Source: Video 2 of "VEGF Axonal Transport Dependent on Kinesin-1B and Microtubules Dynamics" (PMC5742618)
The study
The authors culture hippocampal neurons from embryonic day 17-18 Sprague-Dawley rats, transfect them with a plasmid encoding human VEGF165 fused to eGFP, and film the fluorescence in axons by live confocal imaging to ask how neurons handle VEGF.

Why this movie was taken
It is part of the basic description of VEGF-eGFP in axons of neurons with no drug or knockdown. It shows one stretch of axon from a 9-day-old culture, at 37°C, imaged with a 63x oil objective. Green is VEGF-eGFP, the only marker; nothing else in the cell is labelled. Axons were chosen by shape (thinner and longer than other neurites) and imaged more than 50 µm from the cell body. Single panel: the cell body lies toward the left, the axon terminus toward the right. About 0.67 s per frame, for about 154 s; the clock is printed at upper right. Scale bar 5 µm.

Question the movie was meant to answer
How does the VEGF-eGFP signal in the axon behave over time, and does its position change or stay the same?

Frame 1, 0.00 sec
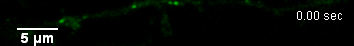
This axon belongs to a young hippocampal neuron that is making VEGF165-eGFP. VEGF165 is a secreted growth factor, so the fusion should enter the ER, pass through the Golgi and be packed into membrane carriers. Neuropeptides and neurotrophins such as BDNF travel in carriers like these: kinesins move them along microtubules toward the terminal, dynein brings them back toward the soma, and many pause until a stimulus makes them fuse with the plasma membrane. Whether VEGF is handled this way, or sits still in the axon, is what the recording tests.

At time zero the axon, more than 50 µm from its soma, already contains VEGF-eGFP, so the protein has reached well beyond its site of synthesis. Much of it is concentrated in a few compact puncta several micrometres apart, including a close pair mid-axon and one at the edge of a wider, dimly labelled swelling nearer the soma. These are probably vesicles or small vesicle clusters, too small for this microscope to resolve singly. The fainter signal between them could be fusion protein in axonal ER, dimmer carriers or background. An acidic lumen would also dim eGFP, so brightness is not a direct measure of cargo. One frame cannot separate moving from docked carriers.

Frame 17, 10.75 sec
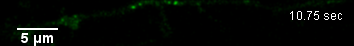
The axon is moving two VEGF-eGFP carriers toward its terminal while holding others in place. The bright carrier at the swelling's edge does not simply dim: it runs across the swelling from the soma-ward to the terminal-ward side, about 2 µm in 2 s, roughly 1 µm/s. It is lost for a moment near the exit, and from 4.03 s a punctum stays there, so the swelling has probably caught it.

Ahead of it, a dimmer carrier runs about 1.4 µm by 1.34 s, halts until about 4 s, then goes on at about 0.8 µm/s and reaches the first bright punctum by 8.74 s. From about 10 s a dim spot stands just beyond that punctum, brighter than the same place was just before, so this carrier has probably passed it. Runs this directed are too fast for diffusion. They fit vesicles pulled by kinesin along microtubules; fly axons move dense-core vesicles with kinesin-1, kinesin-3 and dynein (PMC12772503). The halt may reflect brief motor detachment or an obstacle.

The first bright punctum and the mid-axon pair stay put, so they are probably tethered or paused, and the same stretch of axon remains passable.

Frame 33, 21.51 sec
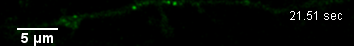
The axon is mainly holding VEGF-eGFP in place over these 11 seconds. The first bright punctum and the mid-axon pair, whose members sit about 0.8 µm apart, stay within roughly 0.1 µm of their positions. Free vesicles would probably wander further, so these carriers are probably tethered to actin or other cytoskeleton, or have motors that are disengaged or balanced. Anchoring at a release site is possible, but no synaptic marker tests that.

No carrier makes a run that can be followed like the earlier ones. A punctum at the soma-ward edge of the swelling brightens at 14.11 s and is faint again by 16.13 s without leaving its place, so a resident that flickers or shifts in focus is likelier than a passing vesicle. The carrier caught at the swelling's terminal-ward edge also stays.

The dim spot just beyond the first bright punctum fades at about 13 s and returns in the same place by 19.49 s. The earlier traveller has therefore probably parked there, about 0.8 µm farther on, although a dim resident that brightened would look the same.

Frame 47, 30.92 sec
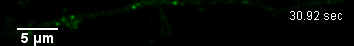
The axon is delivering another VEGF-eGFP carrier toward its terminal while one of its long-held carriers is pulled away toward the soma. A small punctum comes in from the soma side, distinct by 27.55 s, and reaches the near edge of the swelling by 30.92 s. It covers about 1.7 µm at roughly 0.5 µm/s, faster over the last second or so, which again suits a kinesin-driven vesicle. Whether the swelling captures it or lets it through is not yet visible.

The soma-ward member of the mid-axon pair leaves its place after 28.2 s while its partner stays bright. It runs soma-ward about 2.3 µm in 2 s, roughly 1.1 µm/s, dimming until it is lost near 30.9 s. This steady run makes release at its old site unlikely and suits dynein, so its holding was reversible. The swelling's upper punctum also shifts about 0.3 µm soma-ward, then stops, while the first bright punctum remains fixed.

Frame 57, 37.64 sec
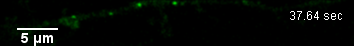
The axon is carrying the new VEGF-eGFP carrier straight through the swelling and on toward its terminal. The punctum enters the soma-ward part of the swelling by 32.26 s, probably lies midway across at 32.93 s, is only faint near the exit at 34.28 s, and is clear again beyond it by 35.62 s. It covers about 6.5 µm in 6.7 s, roughly 1 µm/s and slightly slower after leaving. One vesicle staying attached to kinesin is the simplest reading, though an exchange with a carrier already inside cannot be excluded. The swelling's resident punctum stays behind, so the swelling holds some carriers without trapping all of them.

The first bright punctum, fixed until about 33 s, now creeps roughly 0.7 µm terminal-ward, before the traveller reaches it. Its tether may be loosening, with intermittent kinesin pull, although changing brightness in an unresolved neighbour could contribute. The remaining mid-axon punctum does not move, so each carrier is probably held independently.

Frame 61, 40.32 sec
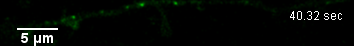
The axon keeps moving the VEGF-eGFP carrier toward its terminal, but unevenly. The traveller that crossed the swelling covers about 2.1 µm in 2.7 s: it first runs at roughly 1.3 µm/s, slows to about 0.4 µm/s by 39.65 s, then partly recovers. It never reverses, so the slowing probably reflects brief kinesin detachment, an obstacle or opposing dynein drag rather than a switch to retrograde transport. It ends dimmer, about 1.8 µm short of the first bright punctum, which has itself crept another 0.3 µm terminal-ward. That slow, continuing drift suggests a loosened tether or weak motor engagement.

A second, fainter punctum appears behind the traveller at 38.31 s and edges only about 0.3 µm terminal-ward. Its arrival is not seen; it may have left the swelling, split from another carrier or come into focus. The swelling's resident and mid-axon puncta scarcely move, so neighbouring carriers on one axon are running, creeping or held at the same time.

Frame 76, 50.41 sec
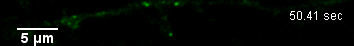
The axon is routing a VEGF-eGFP carrier out of its main shaft into a side branch. The traveller reaches the first bright punctum and can no longer be separated from it by 41.67 s. A punctum emerges just terminal-ward by 43.68 s and stands at the branch point by 45.70 s. It then turns into the branch, runs down one side of the dim, ring-shaped widened end, rounds its tip at about 49.7 s and is on the opposite side by 50.41 s. It is most simply the same vesicle, though exchange at the bright punctum is possible. It slows to about 0.4 µm/s approaching the junction, then runs at up to 1.4 µm/s in the branch. This suggests that kinesin either found a microtubule bending into the branch or switched tracks there. The widened end may be a growth cone or bouton, and the path along its rim suggests a microtubule curving around the tip.

The bright punctum creeps about 0.4 µm more, then nearly stops by 45.70 s, so passing traffic did not carry it off. The remaining mid-axon punctum stays held. Another carrier leaves the swelling at 47.04 s and runs about 2 µm terminal-ward by 50.41 s at roughly 0.6 µm/s, while the swelling's resident stays behind.

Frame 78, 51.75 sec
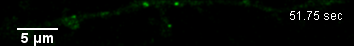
The neuron is already bringing the VEGF-eGFP carrier back along the side branch. Having rounded the tip, the punctum runs up the opposite side of the ring-shaped end, about 0.6 µm by 51.08 s and another 0.5 µm by 51.75 s, an average of roughly 0.8 to 0.9 µm/s. It does not retrace the side it came down, and it keeps moving at nearly the same speed. It remains a single compact spot, so its cargo has evidently not all been released, and it was not captured at the possible delivery site.

A vesicle that goes down one side and returns up the other could be following one microtubule bent into a loop, so kinesin alone might carry it round without any change of motor. A switch to dynein on a second, ordinary track with its plus end at the tip would look the same, because no microtubule is labelled.

The first bright punctum, the remaining mid-axon punctum and the swelling's resident carrier stay essentially in place, so the return is local to this vesicle rather than a movement of the whole axon.

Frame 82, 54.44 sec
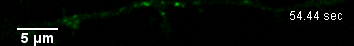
The neuron keeps bringing the VEGF-eGFP carrier back toward the main axon, but the carrier is losing speed as it nears the branch point. The punctum covers about 1.7 µm in 2.7 s without turning back. It starts at roughly 1.2 µm/s, drops to about 0.7 µm/s by 53.77 s and then almost stops, still about 1 µm short of the shaft. It also slowed near this junction on its way out, so the junction probably hinders transport there, perhaps because microtubules end, cross or are crowded, or because opposing motors engage.

In the shaft, a dim carrier between the swelling and the first bright punctum advances about 1 µm terminal-ward between 52.42 and 53.77 s, then stops. It is most simply the one that left the swelling at 47 s, having passed a slower dim punctum on its way, although a handover at that punctum cannot be excluded. The first bright punctum now looks elongated, suggesting at least two closely held carriers. It and the mid-axon punctum stay essentially in place, so holding continues alongside transport.

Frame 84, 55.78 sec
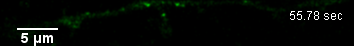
The axon launches another VEGF-eGFP carrier toward its terminal while the carrier in the side branch comes to a halt. A punctum at the upper, terminal-ward edge of the swelling leaves at once and covers about 1.6 µm in 1.3 s. Its roughly 1.2 µm/s is steady across both steps and suits kinesin pulling a vesicle along microtubules. No bright spot remains where it started, so this is probably the swelling's long-held resident now released, although a passing carrier that overlapped it is possible. If so, holding in the swelling is reversible, as it was mid-axon.

The branch carrier stays about 1 µm short of the shaft, shifting barely more than the held puncta do. Its return run has therefore become a pause, with motors probably disengaged or balanced near the junction. The faint punctum ahead of the new traveller also hardly moves, and the first bright and mid-axon puncta remain held.

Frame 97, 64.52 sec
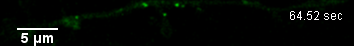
The neuron brings a VEGF-eGFP carrier back to the swelling, so traffic in the main axon now also runs toward the soma. The carrier launched from the swelling first continues about 2.7 µm terminal-ward by 59.1 s at roughly 0.8 µm/s, passing a slower dim punctum, then fades and cannot be followed securely. From about 62 s a punctum approaches from that side. It is clear about 1.6 µm outside the swelling at 63.17 s, and by 64.52 s it has moved back to the swelling's upper, terminal-ward edge, at roughly 1.2 µm/s. This speed and direction suit dynein on plus-end-outward axonal microtubules. It may be the same carrier after a reversal, but a different returning carrier is equally possible.

The branch carrier stays within about 0.1–0.2 µm and remains bright for nearly 9 s. Its pause is therefore stable, with no sign of bulk release. The first bright punctum settles about 0.3 µm soma-ward by 61.83 s, perhaps by slack in its tether or by brightness shifting between unresolved carriers, while the mid-axon punctum remains held.

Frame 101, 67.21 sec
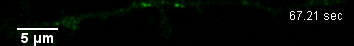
The neuron now sends two VEGF-eGFP carriers toward the soma at once. The branch carrier ends its roughly 9 s pause, crosses the junction that had held it, and turns soma-ward along the main axon. It covers about 2.4 µm in 2.7 s at a nearly constant 0.9 µm/s, ending about 0.6 µm short of the first bright punctum. Its exit from the branch and soma-ward turn make dynein the likeliest motor, and its quick restart suggests that the pause was reversible, with cargo and motors retained. Having entered and left the branch, this vesicle was evidently not committed to delivery there.

The carrier that returned to the swelling crosses it, at first at about 0.7 µm/s. It is indistinct at 66.53 s, but a punctum just beyond the soma-ward edge at 67.21 s is most simply the same vesicle. The swelling therefore probably lets traffic pass both ways. The first bright and mid-axon puncta remain held, so these carriers move independently of their neighbours.

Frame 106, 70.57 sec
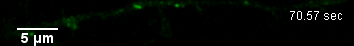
The neuron is drawing VEGF-eGFP toward its soma, and the first bright punctum, which has been held or barely creeping until now, joins that movement. The carrier from the branch closes to about 0.5 µm behind it and drops from roughly 0.9 to 0.2-0.3 µm/s. The two then shift soma-ward together by about 1 µm in 3.4 s at a nearly constant spacing, faster in the last step, and end as one elongated spot. Their parallel motion suggests that the arriving vesicle engages or is linked to the held one, or that dynein has separately overcome that carrier's tether. Contact, shared motors and coincidence cannot be told apart here.

The carrier that crossed the swelling continues soma-ward, covering about 1.2 µm by 68.5 s at roughly 0.9 µm/s, as expected of dynein, so it was not caught there. It is then lost beside the scale bar. A dim spot farther toward the soma at 70.57 s was already in that area before the carrier arrived, so it is probably a resident. The mid-axon punctum stays within about 0.1 µm, so this is not a shift of the whole axon.

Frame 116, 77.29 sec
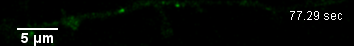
The axon uncouples the two VEGF-eGFP carriers that had been moving soma-ward together. The elongated spot splits by 71.91 s: the leading, brighter carrier continues about 1.7 µm toward the soma by 77.29 s, while the trailing one stays within about 0.2 µm until 75.94 s. Any link between them was therefore transient, though their identities may have been exchanged while they overlapped. The leader averages only 0.25 µm/s, briefly nearing 0.45 and falling to about 0.1 as it closes on a dim punctum ahead. Such slow but persistent progress suggests dynein working against opposing kinesin, residual tethering or crowding.

The trailing carrier begins to edge terminal-ward after about 75 s and by 77.29 s is no longer at its place. Faint signal about 0.5 µm farther on suggests that it has started toward the terminal while dimming, perhaps as kinesin engages, but focus change and release are not excluded. The mid-axon punctum stays held.

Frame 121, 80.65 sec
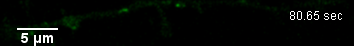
The axon's soma-ward carrier stalls, then gives back a little ground toward the terminal. The bright punctum that had been creeping toward the soma stays within about 0.1 µm until 78.63 s, where it meets the dim punctum ahead. Its bright centre then shifts roughly 0.5 µm terminal-ward by 79.98 s, mostly in one step, and stops. By 80.65 s the spot is elongated, with a fainter part left on the soma side, so two carriers probably lie here. The bright vesicle may have been pulled back briefly by kinesin after dynein lost its hold, or recoiled from an elastic tether. Changing brightness between two unresolved carriers could also produce so small a shift, so a true reversal of transport is not established.

A faint punctum appears by 78.6 s about 1 µm terminal-ward of where the trailing carrier was last clear, and stays there. It may be that carrier, now paused again, although it is dim. The mid-axon punctum remains fixed, so the axon as a whole has not moved. The branch holds only dim VEGF-eGFP, and no other carrier makes a run that can be followed.

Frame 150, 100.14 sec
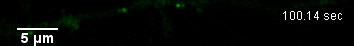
The axon holds its brightest VEGF-eGFP carriers while dimmer ones go on running in both directions. The faint carrier parked near the branch point leaves at about 83 s and covers some 2.3 µm toward the terminal in 2.7 s, roughly 0.9 µm/s, stopping about 1 µm short of the mid-axon punctum. Farther out, a dim carrier that had been almost still leaves its place at about 94 s and runs soma-ward some 4.6 µm by 100.14 s. Its steady 0.8 µm/s suits dynein on plus-end-outward microtubules and shows that VEGF is also coming back from the more distal axon.

The carrier that had been creeping toward the soma ends its retreat. It wavers by up to about 0.5 µm, lying farthest soma-ward at 93.42 s and partly back by 96.78 s, with little net displacement. Such confined motion fits a flexible tether or balanced kinesin and dynein. Its hold has thus re-formed a few micrometres from its original site, so stopping is probably not restricted to one fixed anchoring point.

The mid-axon punctum stays within about 0.15 µm. Both main puncta dim and are bright again by 100.14 s, which favours focus drift over VEGF release. The swelling and branch keep their dim signal.

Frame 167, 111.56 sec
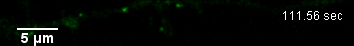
The axon steers a VEGF-eGFP carrier from the main shaft into the side branch. A punctum passes the mid-axon punctum by 104.17 s and runs soma-ward past a held spot, about 2 µm at roughly 1 µm/s, to reach the junction by 106.19 s. It may be the carrier that had been returning from the distal axon, but dim, unlinked spots between the two runs leave that open. It hardly moves until 107.53 s, then turns into the branch by 108.2 s. It runs down the branch, faint around 109.5 s, and stands as a brighter spot on the soma-ward side of the widened end at 111.56 s. Dynein probably brought it to the junction and kinesin took over after the pause there, as in a vesicle that carries both motors.

Another carrier runs soma-ward along the shaft from 110.2 s, about 1.4 µm at roughly 1 µm/s, and reaches the swelling's terminal-ward edge at 111.56 s, again as dynein would drive. On the soma side of the swelling, a dim carrier shifts about 1.2 µm terminal-ward by 104.8 s and stops. The former creeping carrier and the mid-axon pair stay within about 0.1 µm, so their tethering persists beside passing traffic.

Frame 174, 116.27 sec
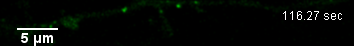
The axon is now moving three VEGF-eGFP carriers at once in different directions. In the branch, the punctum runs outward along the soma-ward side of the widened end, crosses its tip by 112.91 s and returns along the other side. It holds roughly 1 µm/s around the turn and slows only near the junction, to about 0.4 µm/s in the last step. The earlier visitor took the same path around the same rim, in the same sense. Two vesicles sharing one U-turn strengthens the case for a looped microtubule, so kinesin alone could round the tip, although a switch to dynein on a second track is possible. The branch end again fails to capture its carrier.

The punctum at the swelling's terminal-ward edge crosses to the soma side and beyond, about 3.9 µm at 0.8 µm/s, fitting dynein. This strengthens the case for two-way passage. The mid-axon pair's dim companion creeps away, then runs terminal-ward at up to 1.1 µm/s, probably by kinesin engagement after untethering. Its bright partner and the former creeper stay put.

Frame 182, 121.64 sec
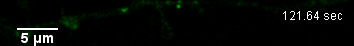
The neuron takes the VEGF-eGFP carrier out of the side branch and sends it on toward the terminal. The punctum leaves the branch at about 1 µm/s, slows to 0.4 µm/s as it veers slightly soma-ward near the shaft, then swings round by 118.96 s. It runs about 2.8 µm at a steady 1 µm/s, past a dim resident, to lie beside the mid-axon punctum. The earlier branch visitor turned soma-ward at this junction, so vesicles leaving the branch can go either way, probably according to the track and motor they engage. Kinesin probably drives this outward run.

Soma-ward of the swelling, one carrier keeps receding at about 0.75 µm/s, partly hidden by the scale bar, as dynein would drive. Another runs the opposite way and reaches the swelling at roughly 0.5 µm/s. It may be the receding carrier's neighbour turning back, or a vesicle just arriving from the soma, because several nearly touch at about 117 s.

The mid-axon pair's former companion stops about 2 µm terminal-ward and stays within 0.1–0.2 µm, probably re-tethered. The bright mid-axon punctum and the former creeper remain held.

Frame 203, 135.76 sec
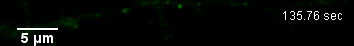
The axon carries three VEGF-eGFP carriers toward its terminal, at different speeds. The slowest clears the region beside the scale bar by 123.66 s, reaches the swelling's soma-ward edge at 126.35 s, and is most simply the spot inside it at 129.04 s. It is beyond the exit by 133.07 s and 1.5 µm farther on by 135.76 s. It covers about 6.3 µm at roughly 0.5 µm/s, half the first crosser's speed, slowing inside the swelling. Kinesin probably drives it, perhaps with fewer engaged motors or against dynein drag.

Ahead of it, another carrier leaves the swelling by 123.66 s, probably the one that had just reached it, and runs at about 0.9 µm/s. It reaches a faint punctum at about 127 s, and one spot goes on briefly before being lost about 1 µm short of the former creeper.

The carrier that left the branch reaches the mid-axon pair's former companion by about 124–125 s. A dim carrier then emerges beyond and runs about 3.5 µm in 4.7 s, roughly 0.75 µm/s, slows, and stops by 132.4 s. It is most simply the same vesicle passing a held one. The mid-axon punctum and the creeper remain held within about 0.2 µm.

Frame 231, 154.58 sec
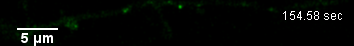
The axon ends the recording still sending VEGF-eGFP carriers toward the terminal while its brightest ones stay put. The slow carrier that crossed the swelling covers another 1.7 µm by 139.12 s and is no longer separate from the former creeper by 141.81 s. No punctum clearly emerges beyond, so capture, fading and unseen passage remain possible. A dim carrier from near the branch point reaches the mid-axon punctum at about 139 s, and a spot continues beyond it by 141 s, most simply the same vesicle passing at about 0.8 µm/s.

Farther out, a carrier is distinct by 147 s and has gone about 8 µm by 154.58 s. Its roughly 1 µm/s fits kinesin, although dim residents hide it for about 2 s. Ahead of it another runs about 2–3 µm between 147 and 151 s. The mid-axon punctum, its former companion and the creeper stay within about 0.15 µm, their holds intact.

Over 154 s, then, some VEGF-eGFP carriers keep their place while others run both ways, pause, turn and restart. This vesicle-like trafficking probably lets the axon both distribute and store VEGF; no release was established.

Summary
The neuron packs VEGF-eGFP into compact carriers, probably secretory vesicles, that its axon either holds or moves. Runs at about 0.5–1.4 µm/s are too fast and directed for diffusion and fit kinesin and dynein on microtubules, though no motor was tested. Two terminal-ward carriers ran early (0–10 s); one was probably caught at the swelling's far edge. A mid-axon carrier left soma-ward at 28 s, and another crossed the swelling at 31–36 s. A carrier, most simply that one, entered a side branch, rounded its tip at about 50 s, paused near the junction for some 9 s, then turned soma-ward by 67 s. A long-held carrier crept terminal-ward, moved soma-ward at 67–77 s, and was held again at a new site. Traffic went on among dim carriers (83–100 s). A second branch visitor took the same path round the tip and turned terminal-ward (108–122 s), and further carriers ran terminal-ward to the end. The brighter mid-axon punctum shifted only about 0.7 µm over 154 s. The axon thus probably stores and redistributes VEGF at once; release was not established.

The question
VEGF-eGFP in this axon is punctate, and its position changes for some carriers but hardly for others. The movie answers this clearly for one axon. Frames from 30.92 to 40.32 s show terminal-ward transport through the swelling; 45.70–67.21 s show branch entry, a turn round the tip, pausing and soma-ward exit; 94–100 s show a long soma-ward run in the distal axon; 111.56–121.64 s show traffic both ways. The mid-axon punctum, compared at 0.00, 64.52 and 154.58 s, shows prolonged holding. Carriers can switch between running, pausing and, at least at the branch, changing direction. The answer is only partial for how common each behaviour is, because dim or overlapping puncta are hard to follow and part of the axon lies at the edge of the field. Cargo fate and vesicle identity are not resolved.

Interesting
First, two carriers enter the branch, go down one side of its ring-shaped end, round the tip and come up the other side, at 47–53 s and 111–116 s. Neither is captured, and both slow near the junction. A looped microtubule could explain the shared path, and track ends or crowding the slowing. The path is secure, the cause speculative. Image VEGF with labelled tubulin and EB3, then acutely inhibit dynein.

Second, the swelling holds some carriers, one probably from about 2–4 s to 54 s, but lets others cross both ways. It may be a bouton that samples passing cargo; passage is fairly secure, bouton identity unknown. Label synapsin or Bassoon and compare pausing inside and outside.

Third, the creeping carrier is released and held again elsewhere, moving briefly alongside another at 67–71 s. Tethers may be reversible and not confined to fixed sites; confidence is moderate because the carriers overlap. Photoactivate single carriers, disrupt actin, or depolarise the neuron; pHluorin-tagged VEGF would test whether held carriers release cargo.

